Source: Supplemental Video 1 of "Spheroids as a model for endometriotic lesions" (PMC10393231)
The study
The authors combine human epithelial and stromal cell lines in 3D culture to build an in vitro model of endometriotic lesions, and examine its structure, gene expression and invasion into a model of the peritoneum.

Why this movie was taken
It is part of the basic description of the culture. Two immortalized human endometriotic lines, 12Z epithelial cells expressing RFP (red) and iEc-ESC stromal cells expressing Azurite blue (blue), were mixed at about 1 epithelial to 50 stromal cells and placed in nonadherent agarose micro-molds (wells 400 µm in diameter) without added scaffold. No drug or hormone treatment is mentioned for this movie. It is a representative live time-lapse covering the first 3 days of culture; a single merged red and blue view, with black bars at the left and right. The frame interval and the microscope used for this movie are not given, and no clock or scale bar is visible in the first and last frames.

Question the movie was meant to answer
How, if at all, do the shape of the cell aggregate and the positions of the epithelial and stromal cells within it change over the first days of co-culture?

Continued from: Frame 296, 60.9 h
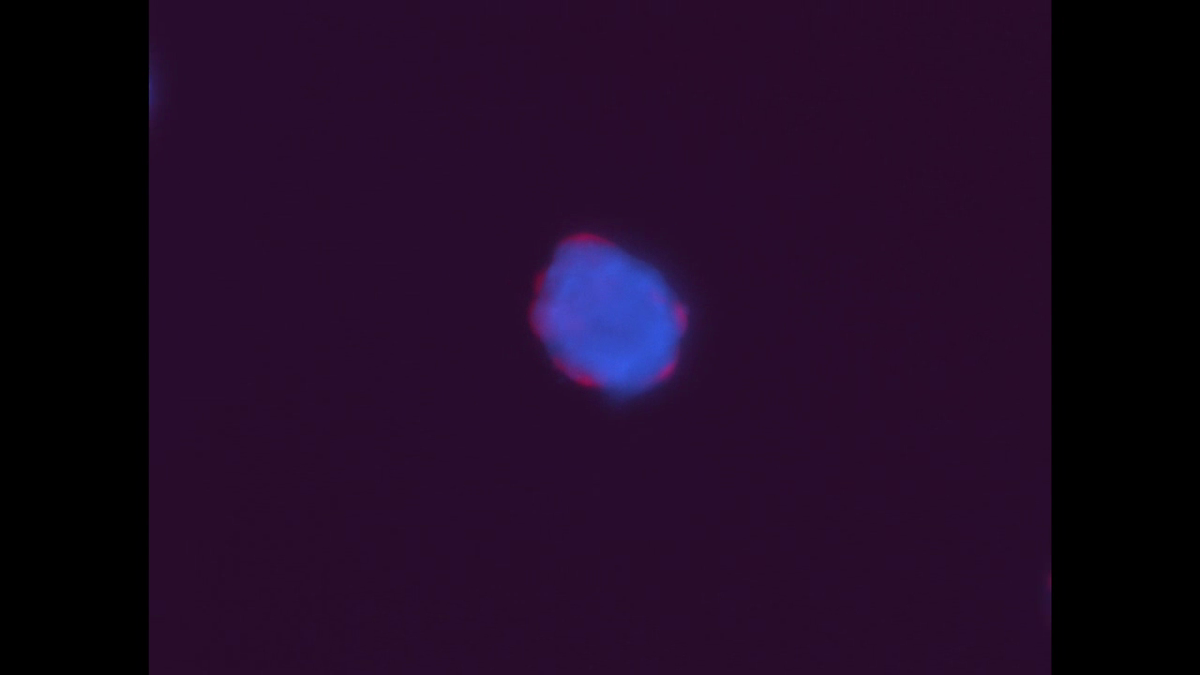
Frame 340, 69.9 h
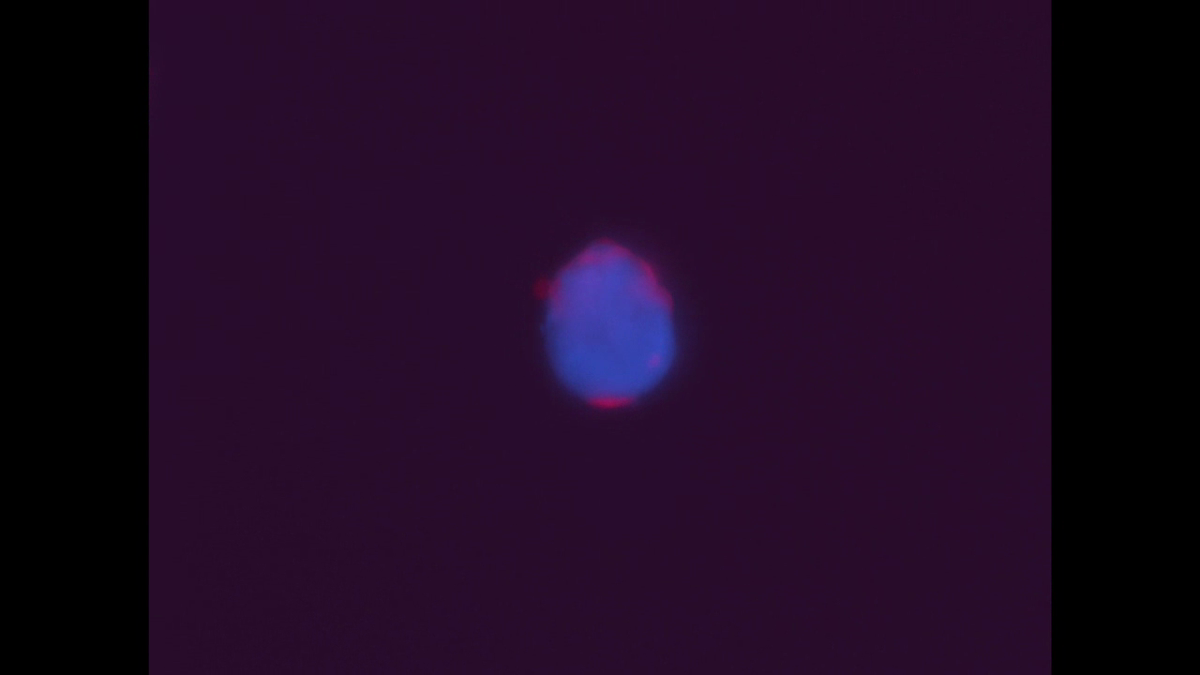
The aggregate turns largely as one tissue while its epithelial cells gather into two polar patches on the rim. The cap at the top, the right-side RFP patches and the faint focus over the upper right all swing clockwise, the focus by roughly 60 degrees and mostly early, so bulk rotation explains much of this redistribution. The oval's long axis turns only about half as far, so stromal reshaping or tilt must also contribute. The body looks narrower mainly because its long axis has swung upright: both axes shorten by only 2 to 3 per cent, so compaction adds little. Azurite dims, giving no support for denser packing; focus or bleaching could be responsible.

The two right-side epithelial patches converge into one patch at the bottom, while RFP-positive cells form a broad, nearly continuous arc over the tapered top, probably by local spreading or fusion of contacts. The lower left and right margins are now largely bare, so the coat remains incomplete. A round RFP-positive cell protrudes at the top at 65.4 h, and another, or the same one, at the upper left by 69.9 h, suggesting rounding and weak attachment. Surface preference has lasted through repeated turning, though buried epithelial cells remain possible.

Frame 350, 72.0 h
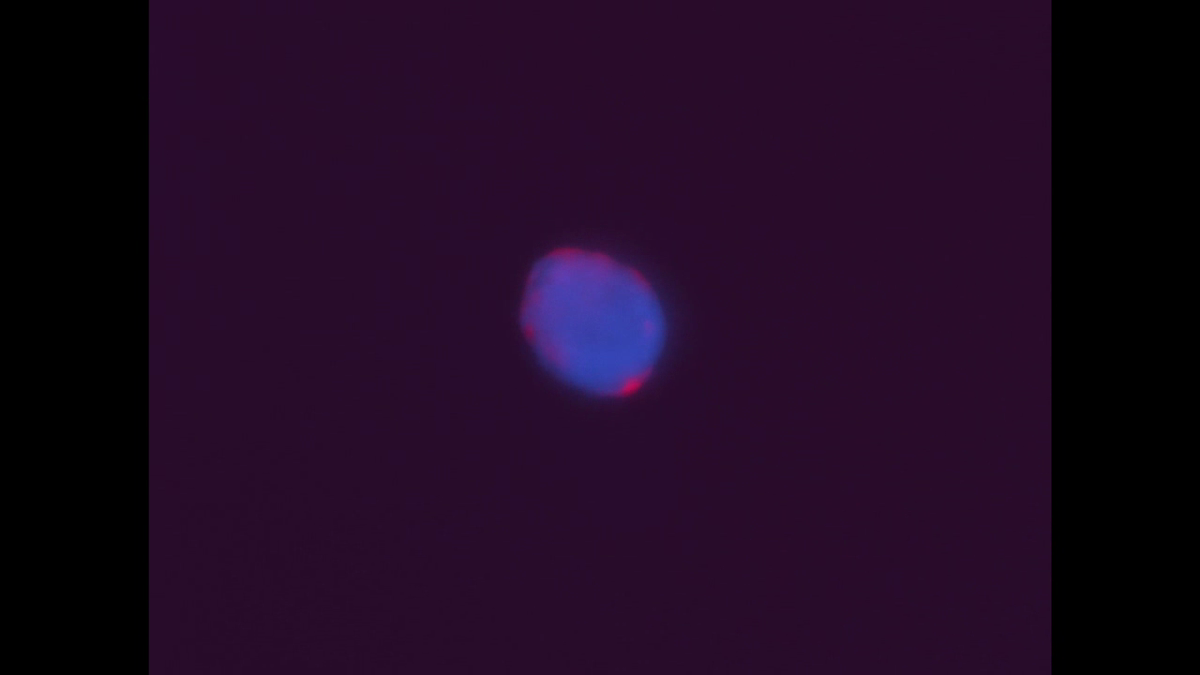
The aggregate is now cohesive enough to turn almost as a rigid body, and its epithelial cells ride on the stromal surface. After rocking clockwise by about 15 degrees, it swings counterclockwise by about 45, for a net turn of roughly 30 degrees; most of the return falls in the last image step, so its true speed is unknown. The bright RFP-positive pole patch, the faint focus over the right side and the long axis all turn together with no clear size change, so this is rotation, not cell migration or further compaction. Traction or fluid disturbance could drive it.

Before the main turn, the protruding epithelial cell at the upper left draws in by 70.3 h and lies flush by 71.0 h. Spreading contacts with stroma probably recaptured it, though tilt could hide it.

Over three days, the stromal cells turned a ragged pile into a smooth oval, and visible epithelial cells became mainly peripheral. This supports partial outward sorting over a stromal core, but the coat is incomplete and buried epithelial cells cannot be excluded.

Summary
Stromal and epithelial cells that cannot grip agarose bind one another, and tension across those contacts, probably actomyosin-driven, turns the loose pile into tissue. At 0 h, the stromal cells form a ragged heap with single RFP-positive epithelial cells over its middle and at its rim. The stromal cells clump by 2.5 h and contract unevenly by 5.0 h. A cleft opens at 6.2 h, then closes as its lower arm withdraws by 7.4 h. By 9.9 h the body is compact and nearly smooth, with half its starting projected area, and most shrinkage is over by about 14 h.

From 13.6 h the aggregate turns largely as one body, in both directions, while its surface keeps remodelling. Epithelial cells bulge at the rim, flatten over stroma by 28.5 h, clump again by 38.4 h, and mark most sides by 56.5 h. By 72.0 h a smooth oval, a little over half its starting width, carries a broken epithelial rim. Differences in adhesion or cortical tension probably keep epithelial cells outside, but neither was measured. Epithelial polarity is an alternative: in embryonic stem cell aggregates, the more adhesive cells can end up outside by forming a polarised surface layer (PMC7788919).

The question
The movie answers the shape question clearly and the position question partly. Frames from 0.0 to 9.9 h show compaction and smoothing. Those from 28.5 to 60.9 h show continued reshaping, and 72.0 h shows the compact oval. Visible epithelial cells go from scattered (0.0 h) to mainly peripheral (28.5, 53.0 and 72.0 h), and a neighbouring aggregate also carries RFP at its edge at 53.0 h. The path is not steady: between about 36 and 47 h much RFP overlies the stroma, and the rim zone holds no more of it than its share of area. From 53 to 65 h it holds over nine tenths of the distinct RFP foci. This supports partial outward sorting, without a complete epithelial coat. The merged view cannot exclude buried epithelial cells, dense stroma may hide RFP, and tilt, focus and the brightness change at 53.0 h complicate comparison. Each exposure is held for about 1.2 h by the labels until near 57 h and about 0.6 h after, so late rates may not compare with early ones. Optical sections through cleared spheroids would settle the position question.

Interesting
1. Total RFP signal rises about 2.5-fold between 22 and 52 h, and by a further 1.7-fold from 53 to 72 h after the brightness change, while the whole body does not grow. Epithelial cells may proliferate at the surface, or they may brighten or emerge from hidden positions. Confidence is moderate for the rise, since display scaling is unknown, and low for proliferation. EdU labelling and counts of nuclear-tagged epithelial cells would test it.

2. Epithelial cells spread on stroma, then clump again (23.5–38.4 h). Their mutual cohesion and their adhesion to stroma may be closely balanced, or a basement membrane may still be immature. Confidence is moderate for the shape change and low for the cause. Both lines express N-cadherin (PMC10296165), so laminin imaging, with integrin, N-cadherin or E-cadherin blocking, would test it.

3. The aggregate turns as a unit and reverses direction (13.6–18.6 h, 69.9–72.0 h). Cell traction could drive this, but so could fluid disturbance. Confidence is high for the turning and low for its cause. Tracking neighbouring wells, beads and fixed spheroids, with and without myosin inhibition, would separate these.

